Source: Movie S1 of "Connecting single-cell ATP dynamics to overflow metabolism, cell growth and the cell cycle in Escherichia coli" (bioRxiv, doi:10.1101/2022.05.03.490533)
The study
The authors grow Escherichia coli in a microfluidic device similar to the "mother machine", where cells sit in a single row in narrow chambers fed with flowing medium, and use a fluorescent biosensor to follow ATP in single cells over time.

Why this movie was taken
It is part of the basic description of the reference strain (CJW7548, lacZYA deleted) in nutrient-rich medium (M9 with glucose and casamino acids) at 25°C. Cells express QUEEN-2m, a sensor excited at about 405 nm when ATP-bound and 488 nm when ATP-free. The ratio of the two signals (R_ATP) stands for ATP level. Colour shows this ratio: red is high, yellow intermediate, blue low; the bar also gives estimated ATP in mM. Two chambers are shown side by side, with cells coloured on black. The paper calls the cell at the terminal position of a chamber the "mother cell"; which end that is here is not stated. Fluorescence was taken every 6 min; the clock (hh:mm) runs from 00:00 to 41:36. Scale bar 5 µm.

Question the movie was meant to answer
What does the ATP level do over time in individual cells, and how do cells in the same chamber compare?

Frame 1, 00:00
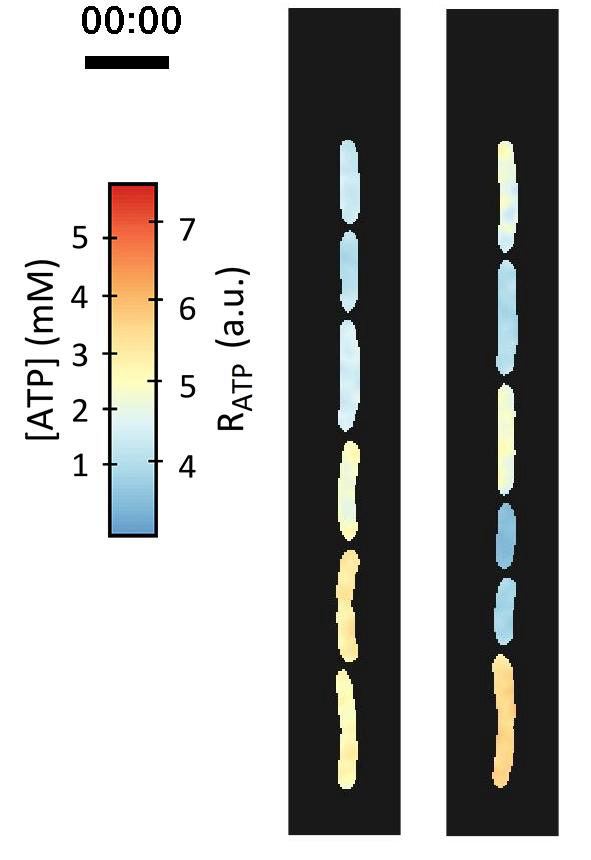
Each *E. coli* cell here balances ATP production, by glycolysis and respiration on glucose and amino acids, against the cost of growth, chiefly protein synthesis. Because the ATP pool turns over within seconds, even a small, brief mismatch between supply and demand should shift its level. QUEEN-2m reports that level as a ratio of ATP-bound to ATP-free sensor, which largely cancels differences in sensor amount. Cells growing in single file push their neighbours toward the open end of the chamber, while the mother cell stays at the closed end and can be followed for many generations. The experiment asks whether ATP stays constant or varies over time, and whether neighbouring relatives share the same level.

At the start, these genetically identical cells already differ severalfold under the same feed, from below 1 mM to about 3.5 mM. In one chamber, three adjacent cells at one end are low and the three at the other are higher; in the other, a high cell sits beside two short, low-ATP cells, probably recently divided sisters. ATP is nearly even within most cells, as expected for a small molecule that diffuses quickly. One frame cannot tell lasting differences between cells from fluctuations caught at different phases.

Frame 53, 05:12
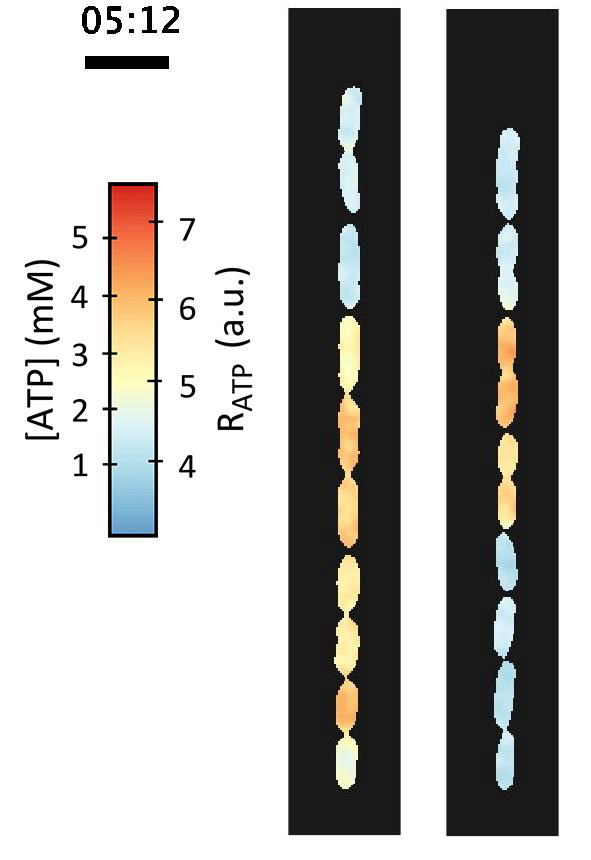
Each cell's ATP level rises and falls within an hour or less, so the differences at the start were at least partly fluctuations caught at different phases. One end of each row stays fixed while the other varies, so the mother cell probably sits at the fixed end. In the first chamber this end cell swings four times between roughly 1-2 and 4 mM, the last time from about 4.5 mM at 04:48 to near 2 by 05:12. In the second it swings as often, last falling from above 4 to below 1 mM within 24 minutes before staying near 1. The two end cells' steps up and down are unrelated, which argues against shared changes in feed or illumination and for internal mismatches between ATP supply and demand.

Growth and division continue through these swings, roughly every 1.5 hours, but end cells are born progressively shorter, from about 4 to 3 µm. Halves joined at a constriction usually match, consistent with shared or recently shared cytoplasm, and larger runs of neighbours also agree. Whether those runs reflect kinship or local conditions remains open.

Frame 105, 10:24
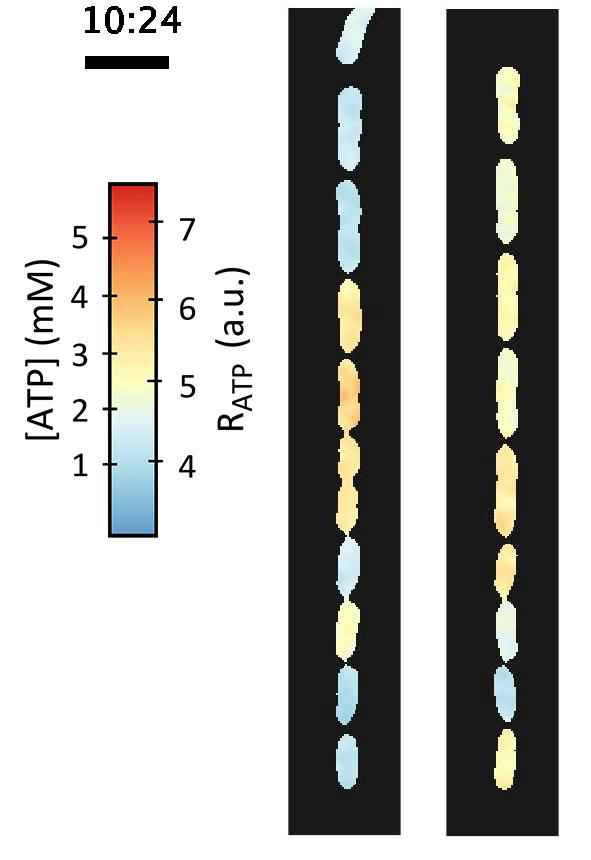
ATP keeps fluctuating without settling toward a common level, and high or low states pass to neither end cell for good. In the first chamber the end cell climbs to about 4 mM by 06:42, sits near 1.4 from 07:18 to 07:48, recovers to about 4.5 and holds there until 09:30, then drops below 1 by 10:06. The other end cell rises from near 1 to 5 mM at 06:42, falls to 1.3 at 07:18, and is back above 4 around 09:00, so episodes last unequal times. Meanwhile both end cells slow down, needing 2.1-2.7 hours per division instead of about 1.5, and are born near 2.4 µm. Their average ATP is no lower than before, so the slowing is not simply an ATP shortage.

A cell bending out of the far end confirms that side as the open mouth, supporting the mother cell at the anchored end. Runs of similar neighbours form and dissolve, and near the closed end a 1 mM cell now abuts one near 3. Some cells touching at narrow joints also differ, probably because finished septa have separated their cytoplasm. Within these local mixtures a position trend exists: the inner third of each row averages about 0.9 mM more than the outer third and is higher in most frames.

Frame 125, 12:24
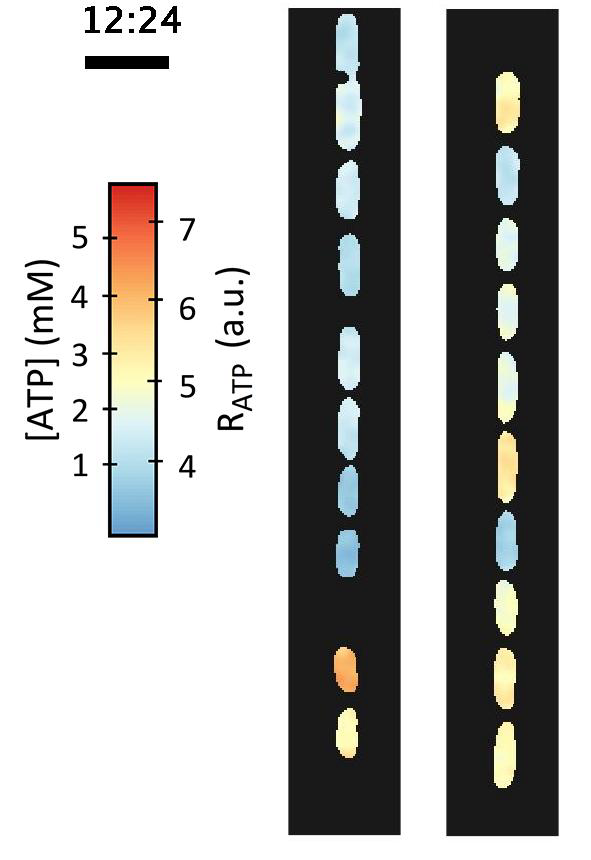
Daughter cells begin with the ATP level of their parent, but how long they share it varies. In the first chamber the end cell recovers from about 1.3 to 4 mM between 10:42 and 11:06, stays near 4.5 as it constricts, and at 11:48 passes that level to both daughters. They match until about 12:06; by 12:24 the daughter at the closed end has fallen to about 2.6 mM while its sister stays at 4, so septation lets their supply and demand diverge. In the other chamber the end cell peaks above 4 mM, then drops to about 2.4 while constricting; its daughters rise together to about 4 and fall back together. Constriction therefore does not require one ATP level, and kinship can explain some runs of similar neighbours.

By 12:24 all eight outer cells of the first chamber are low, two of them down from roughly 2 and 3 mM to near 0.5 within 18 minutes. Unrelated neighbours may share a local influence, or this may be chance; the mixed levels in the other chamber argue against a device-wide change.

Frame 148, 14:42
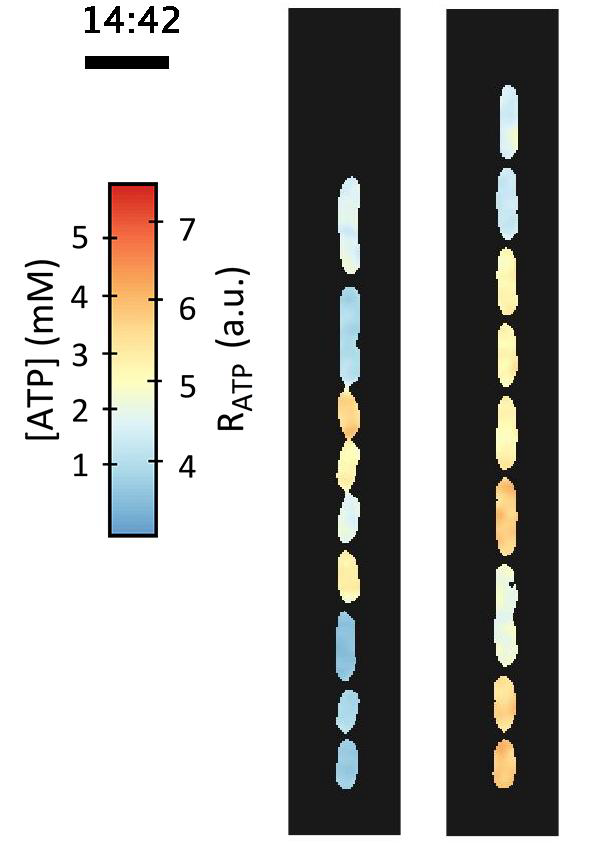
Relatedness at birth sets a starting ATP level, but each cell's later swings depend on its own supply and demand. In the first chamber the end cell falls from near 3 mM to below 1 by 12:48, wavers, then climbs to about 4 as it constricts. Its sister fluctuates out of step, yet by 14:42 the end cell's two new daughters and that sister are all near or below 1 mM. The two new daughters probably share a fall begun around septation; the sister's match may be chance or local influence. Farther out, two adjacent cells reach nearly 4 mM by 13:36 and divide, and their four daughters, similar at 14:18, spread from about 2 to 3.5 mM within 24 minutes.

In the other chamber, the sisters born around 13:12 rise together to above 4 mM and fall together to near 3 by 14:18, staying similar for about an hour. The end cell divides during that fall, and its daughters rebound to about 3.5 by 14:42 while its constricting sister drops near 2. The first chamber's shared low had already broken up by 13:12, so it was transient.

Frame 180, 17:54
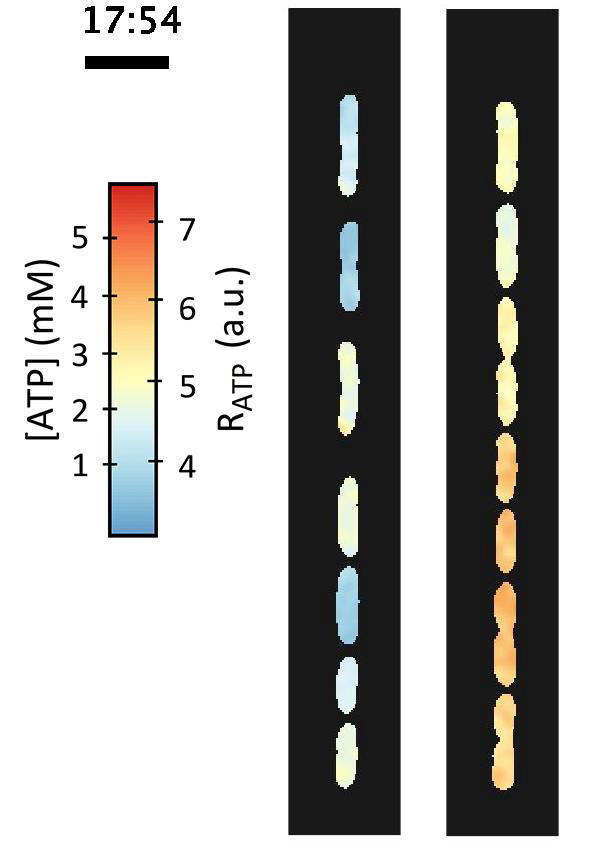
ATP may be partly tied to the cell cycle. The first chamber's end cell rises to 3 mM, drops to 1.3 at 15:54, then climbs to about 4 by 16:24 and stays above 3 as it constricts, as it was high while constricting in two earlier cycles. Its two daughters fall together, both below 1.5 mM by 17:06, within 20 minutes of separating. The link is loose, because the second chamber's end cell constricts near 2.5 mM in one cycle and near 3.5 in the next.

Sisters can also run in opposite phase. In the first chamber the end cell's sister stands at 3 mM around 16:00 while the end cell is near 1.4; within 20 minutes they have exchanged levels, the sister at 1.4 and the end cell near 4. In the second chamber the end cell reaches 4 mM while its sister is near 2, and the sister catches up by 17:54. One possible cause is varying use of acetate overflow, a fast ATP-yielding route active on rich glucose medium, but QUEEN-2m cannot separate that from changing demand.

The second chamber's deep cells are now mostly near 4 mM while the first chamber's are mostly near 2 or below, so again no device-wide shift is evident.

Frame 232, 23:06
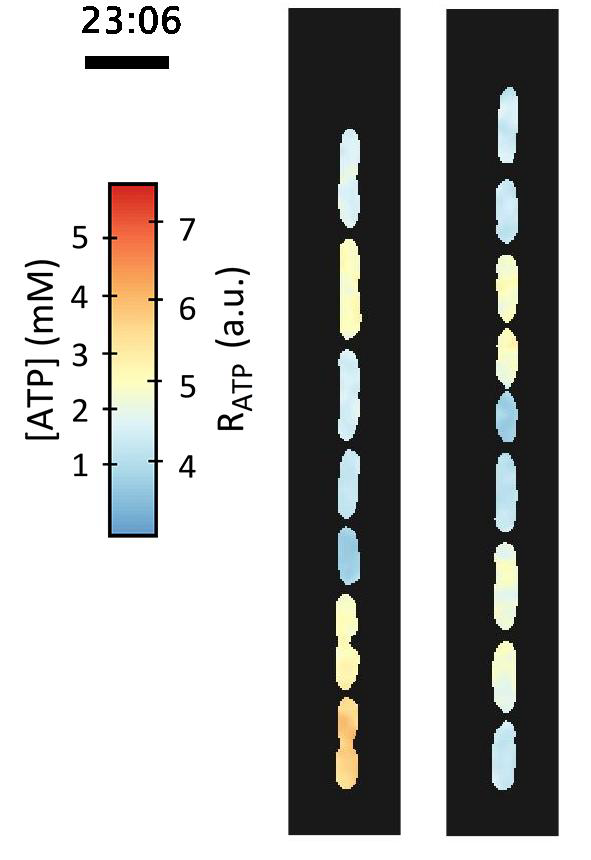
A low-ATP cell can constrict and divide, so any tie between ATP and the cell cycle is a tendency rather than a requirement. The first chamber's end cell is up near 3.6 mM at 18:48 but below 1 at 19:12, and is back only to 1.5-2 when it divides at 19:24. The daughter at the closed end stays mostly at 1-1.4 mM for nearly two hours, begins constricting at about 1.2, rises to about 2 within the last few minutes and divides at 21:36. Its two daughters start alike near 2.4 mM and dip together near 22:00. The end cell then rises to 2.9, drops to 1 at 22:42 and reaches 3.6 by 23:06 while its sister stays near 2-3, both constricting. Over the last 54 minutes the two cells next to them fall from about 4 mM to near 1, so adjacent families differ under the same feed.

The second chamber's high state lasts until about 19:36, though its end cell dips to 1.4 near 19:12, then breaks up in stages. The end cell's daughters are near 2 mM at 20:30, while the next two cells, probably daughters of its neighbour, stay near 4 and decline later. This staggering points to separate supply-demand imbalances, probably metabolic, rather than one change in the chamber.

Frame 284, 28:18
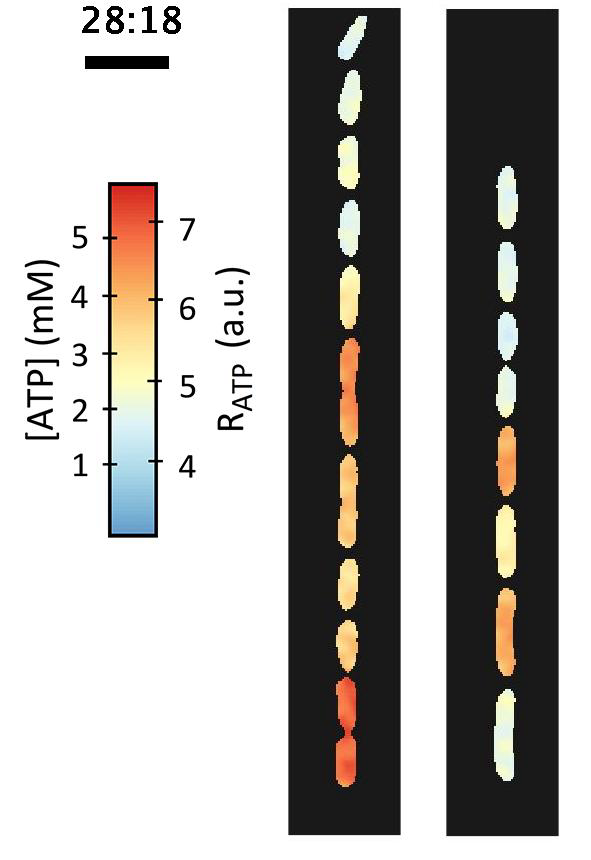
Sister cells start with similar ATP but repeatedly part ways within one short cycle, while the first chamber's end cell shows that ATP can also hold steady. That cell peaks at 4 mM and drops near 1.3 by 23:48, then stays mostly at 2.2-3.3 from 24:54 to 27:06 through a division. It climbs from 3 to 5 mM within half an hour and is still near 5 as it constricts at 28:18, having constricted near 2.5 at 24:48, so division needs no single ATP level.

In the second chamber, the end cell's daughters begin near 2.7 mM at 24:06 and drop together below 1 by 24:24. One is back at 2.6 by 24:48 while the other remains near 1. The low sister recovers to about 3 while constricting, and its own daughters are below 2 by 26:36. Such rapid reversals suggest transient supply-demand mismatches rather than lasting damage. Both end cells now divide about every 1.7 hours, faster than before.

Nearly all of the second chamber's cells reach 2-3.5 mM by 24:00 while the first stays mixed, so a shared local influence or chance remains possible. The position effect strengthens: the inner third of the first chamber exceeds its outer third in every frame, by 1.6 mM on average, and the second chamber's by about 0.5, although deep cells still drop on their own.

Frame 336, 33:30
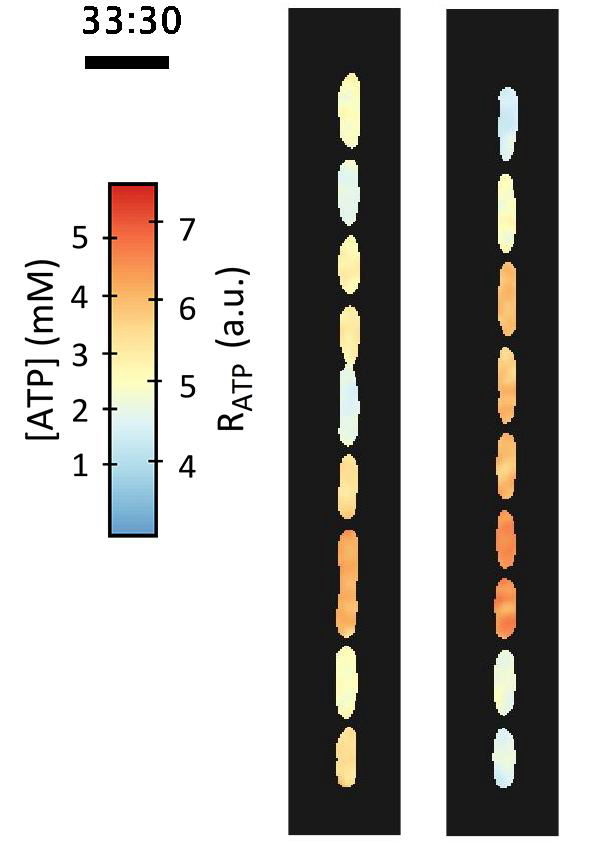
The first chamber's end cell slows its growth severely while its ATP is mostly high, so a large ATP pool does not guarantee fast growth. It divides near 5 mM at 28:18, and its daughters both peak near 5.6. The next division takes almost 3 hours, until 31:12, and the new end cell then lengthens only from 2.8 to about 3.2 µm by 33:00 despite staying near or above 4 mM until 32:42. Its sister also grows slowly, while second-chamber cells elongate about four times faster than the end cell. Old-pole cells retaining aggregates can grow slowly (PMC12802146), and channel mechanics can also limit growth (PMC5938360); neither is visible here. Brief collapses interrupt the high state: at 29:42 the end cell and its sister fall to about 1.7 and 0.5 mM and recover within 12 minutes, and at 31:00 the end cell alone drops near 1.

The second chamber's end cell climbs from 3 mM at 30:54, divides at 31:30, and reaches above 5.5 by 32:36. After the next division its daughters fall together below 2 by 33:12, while the next two cells, daughters of a neighbour near 3, rise to 4.5-5. Adjacent families thus swap levels, favouring internal supply-demand shifts over a local cue.

Inner cells still average over 1 mM more than outer ones in both chambers, though at 30:54 and 33:30 some deep cells are lower.

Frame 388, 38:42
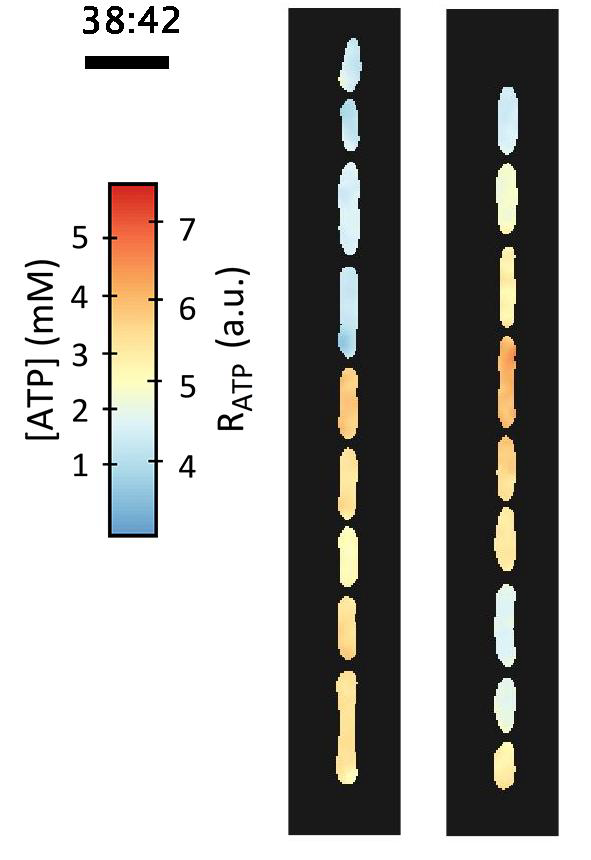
The first chamber's end cell keeps elongating without dividing, and its ATP becomes steadier, so slow growth and a steady ATP pool occur together here. It lengthens from about 3.5 to nearly 7 µm, at roughly a third of the second chamber's rate, and its septum does not form. After a peak of 4.7 mM at 33:42 it stays near 3-3.7, apart from a dip to 1.8 between 36:18 and 36:42. The neighbouring cell also grows slowly and holds close to 3.4 mM from 35:00 to 37:48. Low demand may leave less mismatch to show, but this is a guess.

The second chamber's end cell divides three times meanwhile and swings widely: from about 2 to 4.5 mM at 34:30, 1.7 at 35:00, 4.8 at 35:30, 1.5 at 36:00, about 5 from 36:54 to 37:24, and near 3 as it constricts. Its daughters drop together to 0.9 and 1.5 at 38:00, then separate, reaching 4 and 3 by 38:24 and 3 and 2 by 38:42.

The first chamber's deep cells hold more ATP than those near the mouth throughout, with an abrupt boundary at 38:42: five inner cells at 2.5-3.7 mM, four outer ones at 1.2-1.7. Shared ancestry could produce such blocks, and lower ATP nearest the feed argues against simple nutrient depletion deeper inside. In the second chamber, a lone cell above 5 mM at 36:06, between neighbours near 2 and 3.5, again indicates cell-intrinsic control.

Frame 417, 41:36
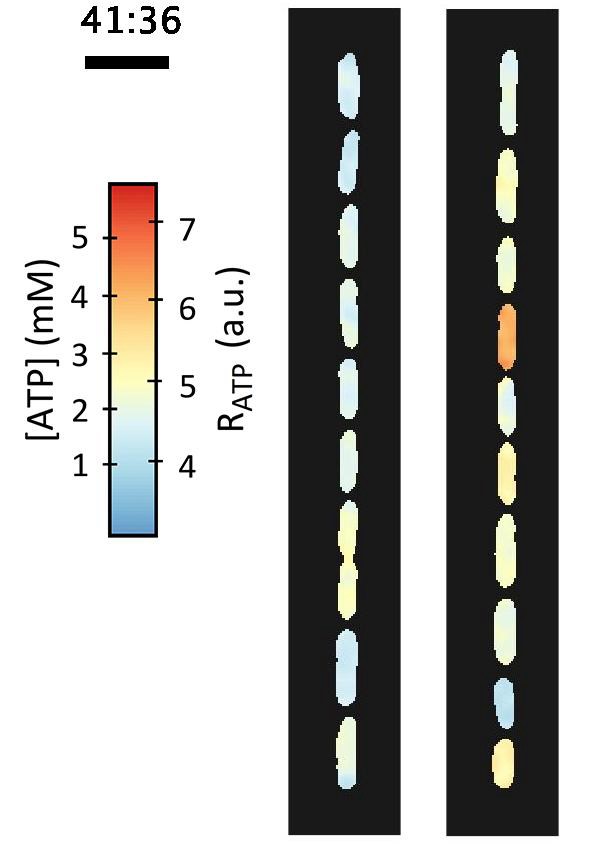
The first chamber's slow end cell finally divides, nine hours after its last division, just as its ATP falls. Its elongation had already slackened further after 38:42, to about 8% per hour, before ATP drops from about 3 to 1 mM between 39:12 and 39:42, so the fall does not explain the slow growth. It constricts with ATP still low and splits at 40:12, at 7.7 µm, into daughters that both start near 1.5 mM. They rise to about 2.7 within 40 minutes and read about 2 and 1.5 at 41:36. Reduced synthesis alone would spare ATP, so the fall probably reflects weaker supply or another demand.

In the second chamber the end cell climbs from below 2 to above 4 mM by 40:12, constricts near 3, and its daughters separate to about 3 and 1 mM. Next to them, another probable sister pair moves together instead, from nearly 4 to below 2 within 30 minutes, then partly back.

The first chamber's deep high-ATP block has dissolved by 41:36, though inner cells were still higher on average over this interval, so position shifts the average without fixing any cell's level. After nearly 42 hours, ATP remains dynamic in each cell, with kinship giving only temporary similarity.

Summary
Each *E. coli* cell maintains a fast-turning ATP pool by balancing glycolysis and respiration against the cost of growth. QUEEN-2m shows that this balance wanders even under steady rich feed. At 00:00 genetically identical cells already ranged from below 1 to about 3.5 mM. Over nearly 42 hours the probable mother cells swung repeatedly between about 1 and 5 mM, losing memory of their level in roughly 20 minutes, except during a steadier late spell in the first chamber. Falls of 2 mM or more within half an hour were routine. The two end cells' step changes were unrelated, so the cause is probably internal supply-demand mismatch, which this sensor cannot resolve. Daughters began within about 0.2 mM of each other and were nearly as different as unrelated neighbours after about an hour. Inner cells averaged 0.8-1 mM more than outer ones. Growth did not simply follow ATP: the first chamber's end cell took nine hours, from 31:12 to 40:12, to divide, although its ATP averaged over 3 mM. By 41:36 cells remained unequal, so ATP never settled at a common level.

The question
The movie answers clearly that ATP fluctuates within individual cells and differs between cells sharing a chamber. Neighbours differ sharply at 33:30, when cells near 2 mM abut cells at 4.5 mM, and at 41:36, when a roughly 3 mM cell lies beside one near 1 mM. Relatives resemble each other only briefly, and sisters can run in opposite phase, as around 16:00. A loose cell-cycle tendency appears in the end cells: over 39 cycles ATP was lowest soon after birth and about 0.65 mM higher just before division, small beside the swings. Two chambers cannot establish how general this or the position effect is, or what causes it. The mother-cell end is inferred.

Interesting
First, cells divide at about 1.5 mM (30:00 in the second chamber, 40:12 in the first) as well as near 5 mM (28:18, 32:48). Division therefore tolerates a wide ATP range. I am confident of the events, less so of absolute concentrations. Aligning many ATP traces to birth and constriction, with a pH-matched control sensor, would test the weak cell-cycle trend.

Second, the first chamber's end cell slowed about fourfold relative to the other chamber from 31:12, first with ATP at 4-5 mM, then steady near 3; ATP fell only at 39:12, after hours of slow growth. Its neighbours slowed less. Old-pole damage or channel confinement might limit growth without draining ATP. I am confident of the slowing, unsure of the cause. An aggregate marker and a growth record of many chambers would separate these.

Third, cells born at about 3.7 µm in the first hours were born near 3 µm from about 09:00 to the end, while end-cell cycles first lengthened to over 2 hours and then partly recovered, and ATP swings persisted throughout. Size may have been adjusting to the device or medium, largely apart from ATP. I am confident of the shortening, unsure of its cause. Longer pre-adaptation before imaging would test it.

